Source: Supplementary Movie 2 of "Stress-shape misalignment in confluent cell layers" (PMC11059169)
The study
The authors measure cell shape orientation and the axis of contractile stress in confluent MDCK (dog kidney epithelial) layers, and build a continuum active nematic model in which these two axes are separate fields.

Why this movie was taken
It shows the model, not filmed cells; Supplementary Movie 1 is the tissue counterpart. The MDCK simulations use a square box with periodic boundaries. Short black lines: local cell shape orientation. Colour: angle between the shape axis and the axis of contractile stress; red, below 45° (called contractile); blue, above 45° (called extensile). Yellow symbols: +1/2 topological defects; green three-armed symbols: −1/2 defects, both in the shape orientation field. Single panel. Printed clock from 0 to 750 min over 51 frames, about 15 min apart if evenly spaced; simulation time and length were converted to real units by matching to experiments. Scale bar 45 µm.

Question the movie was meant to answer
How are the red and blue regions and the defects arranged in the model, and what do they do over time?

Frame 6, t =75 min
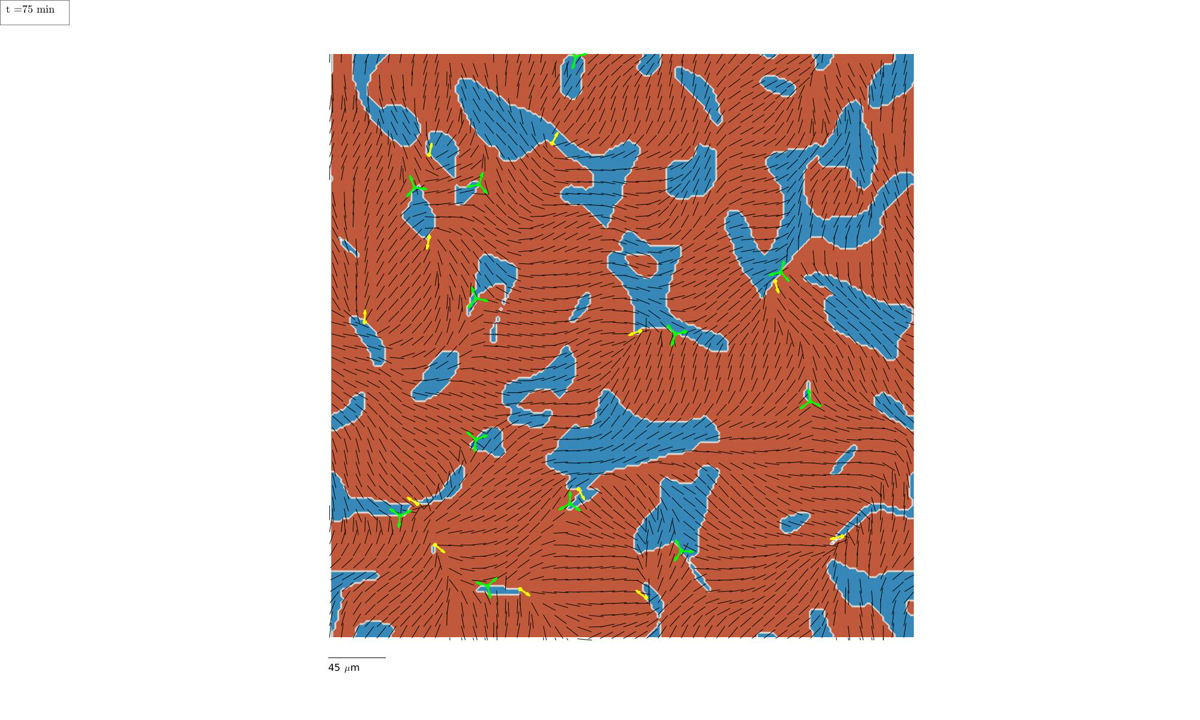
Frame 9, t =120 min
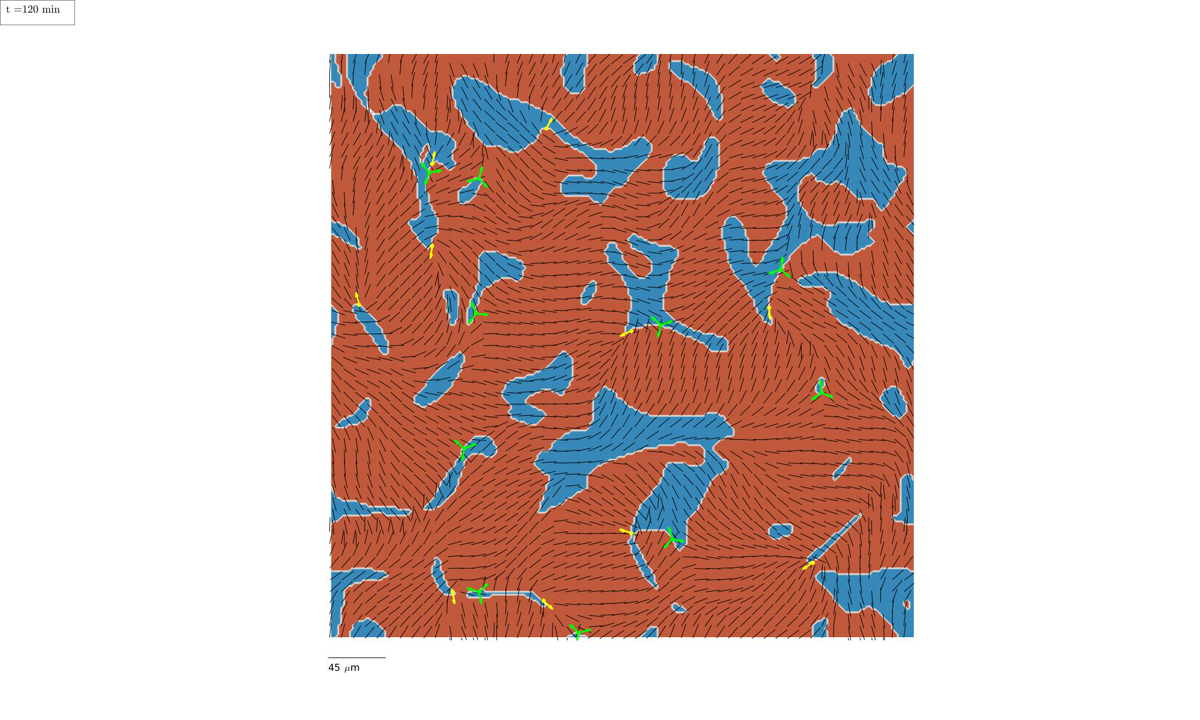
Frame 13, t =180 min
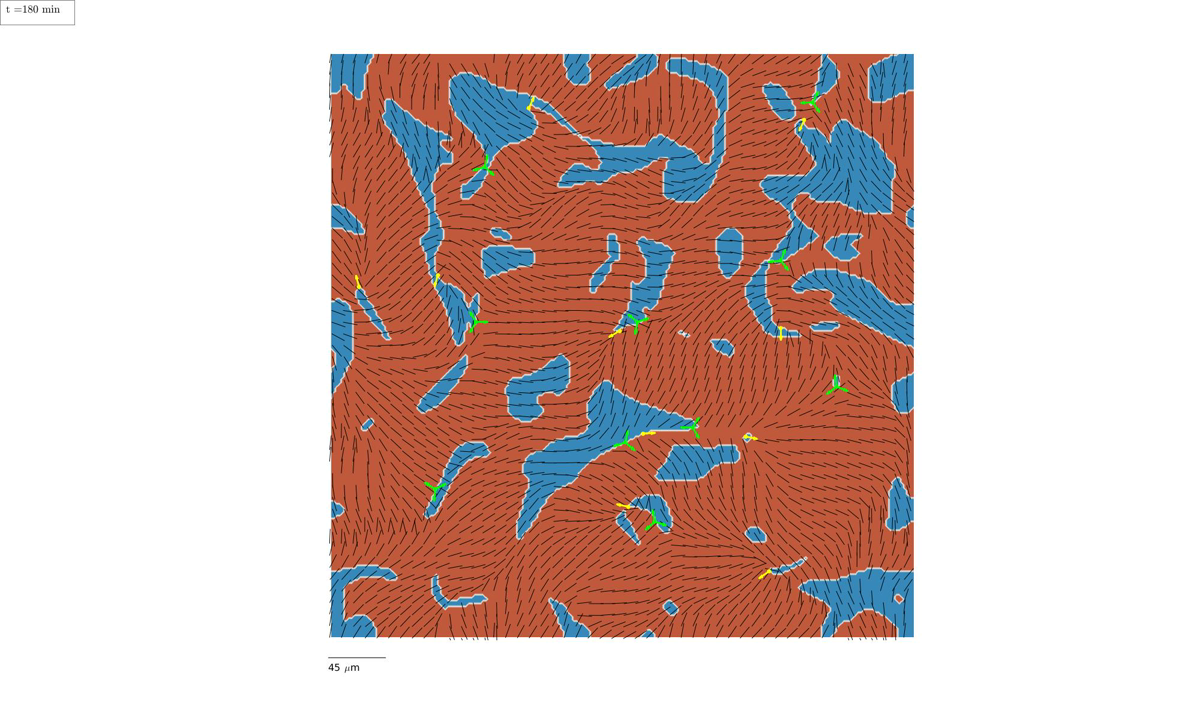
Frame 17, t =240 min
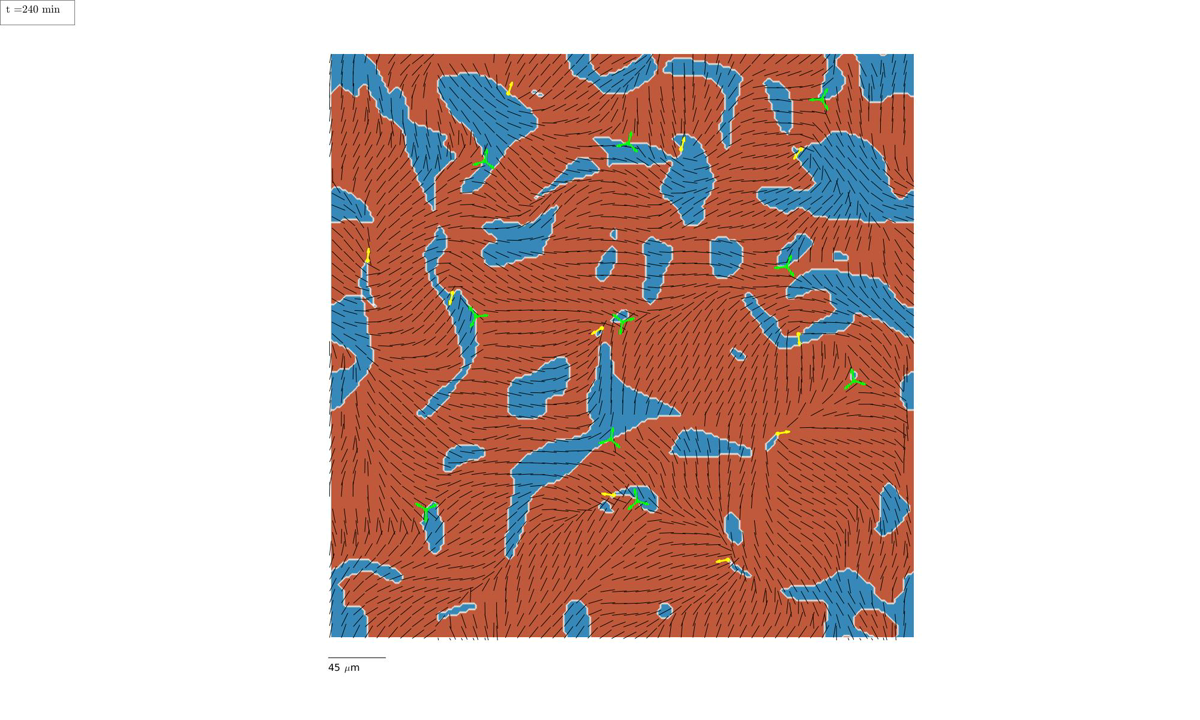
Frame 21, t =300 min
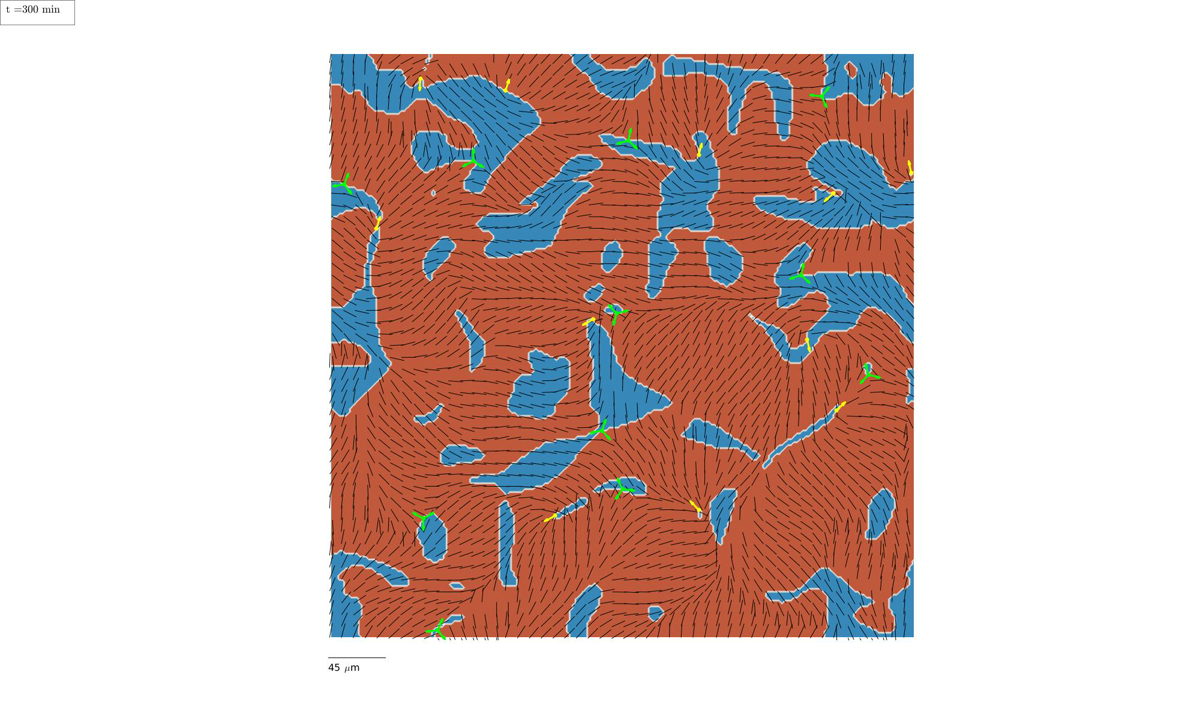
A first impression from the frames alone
A newborn +1/2 and −1/2 stay together for about seven hours without annihilating or escaping. The frames show the pair formed by 15 min at nearly the same place in each displayed frame up to 450 min. By eye its gap opens to about 30 µm and then stays near 17–25 µm. The extensile tissue around it is rebuilt several times meanwhile. Other pairs vanish from a similar gap within one frame step, for example the left-hand pair at 255–270 min. The dipole ends only when a second pair appears beside it by 450 min and inner members cancel. Elastic attraction between opposite charges is established, so something must oppose it for hours. My inference is that tail-first self-propulsion, or stress from the adjoining patch, balances the attraction at a preferred gap. The notes do not mention this longevity.

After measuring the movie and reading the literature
A simulated defect pair drifts together seven hours
In a computer model of a cell sheet, one of the many defect pairs in the movie travels together for about seven hours although such a pair, left to attraction alone, should cancel within an hour; what holds this pair was not tested directly, and it looks like a rare long near-balance, not a proven bound state.

What could not be tested comes first. The movie gives shape lines, symbols and a two-colour map, not stress or flow, so the force that holds this pair cannot be measured. The MDCK movie cannot be used either, because defects are not followed across its 15 min steps.

In a nematic layer a +1/2 and a −1/2 defect attract and normally cancel. The first reader saw one newborn pair stay together for seven hours and proposed a preferred gap. The observation holds: one pair, in 30 of 30 frames from 15 to 450 min, with gap 17-32 µm and, from frame 12, 17-23 µm. No other pair in the movie exceeds 17 frames. Two details were wrong. The pair is not stationary but drifts about 74 µm as a unit, and other pairs take about four to five frames, not one, to close from 30-35 µm. It ends by partner exchange with a new pair.

Attraction alone would be quick. With the published elastic constants an isolated passive pair at 7-11 lattice units collapses in 18-51 min. In the movie the +1/2 tail faces away from its partner in every frame, the direction in which a contractile +1/2 swims.

I rebuilt the model. The Methods value of J gave almost no extensile tissue; the tenfold smaller value in Fig. S1 matched the extensile area and roughly the defect number and speed. In 28 unselected tail-away pairs of similar gap, removing active stress raised annihilation from 7 to 13, and removing flow to 15. So activity opposes attraction in a minority of such pairs. Nine of the 28 separated even without it, so neighbours and background distortion matter too. In long-lived pairs the contrast was small, 7 of 12 against 5 of 12 in matched controls.

A preferred gap is not supported. Only 1 of 28 control pairs stayed between annihilation and escape. Tail-away pairs separate on average in every gap bin, and the movie pair's return towards 20 µm is no stronger than its shuffled steps give in 13% of cases. Yet none of 1,650 associations in 18.7 movie lengths matched its 4,350 steps; the longest was 3,630. With two seeds and my own code, this rarity is not explained.

The paper does not report pair lifetimes in the text or Figs 1-5 and S1. That activity delays annihilation is established. One-field runs had shorter associations, but were not matched in defect density. A matched one-field comparison would settle whether stress lag prolongs pairs.

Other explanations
(1) True bound state with a preferred gap (first reader): about 12%. For: 17-23 µm over 20 frames while drifting and while patches rebuild; no case this long in my 18.7 movie lengths. Against: no restoring drift in the rerun, 1 of 28 matched pairs stayed, movie regression not significant (p=0.13).
(2) Held mainly by neighbouring defects or background distortion, little by activity of its own: about 22%. For: 9 of 28 escape and 4 of 28 stay with stress off. Against: stress off converts 6 of 28 to annihilation. Not testable on this pair.
(3) Passive slowness or pinning: about 3%. Against: 18-51 min collapse of isolated pairs; the pair drifts freely. For: in place, stress-off annihilation of matched pairs took up to 1,180 steps, slower than isolated pairs, but still far below 4,350.
(4) Unseen annihilation and rebirth: <3%. Against: smooth positions and constant polarity.
(5) Clock or scale error does not remove it. +1/2 steps (1.9 LB per frame in the movie; 2.2 per 150 steps and 4.1 per 300 in the rerun) favour the printed clock. The bar implies about 23 µm per 10 LB against about 30 in the text, so µm values are uncertain by about 30%; lattice gaps are not.

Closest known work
NEAREST OPENED: PMC6104062, Active nematics review. Same: 'rather than immediately annihilating' a +1/2 moves away from its −1/2, and opposite charges annihilate on meeting. Left as new: only the description of one pair that drifts together for 30 frames at a roughly steady gap in a model with separate shape and stress axes.
PMC9929493 (opened): imposed activity gradients and jumps turn and trap single defects; no pairs.
PMC8791053 (opened): flow around isolated defects; the search for pairs, attraction and annihilation returned only references.
PMC12518141 (abstract opening only): strings binding defects in endothelial layers; a lead, not opened.
Giomi 2013 and Shankar 2018, cited by PMC6104062, were not opened; PMC4223672 is not in the open collection. The closest theory was therefore not read.

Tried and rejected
Methods J=0.0008: about 2% extensile, rejected; higher activity or fourfold lower J did not match. My first claim that 12 of 12 controls persisted rested on 600 steps, while every stress-off annihilation came later; withdrawn after matched controls. My first claim that 10 of 12 pairs split or collapsed when stress was set to shape is also withdrawn as evidence: the 12 controls did much the same, and in 28 unselected pairs the outcome resembled control. Literature searches for arrested or bound defect pairs found none. Not run: a one-field model matched in defect density and flow speed.

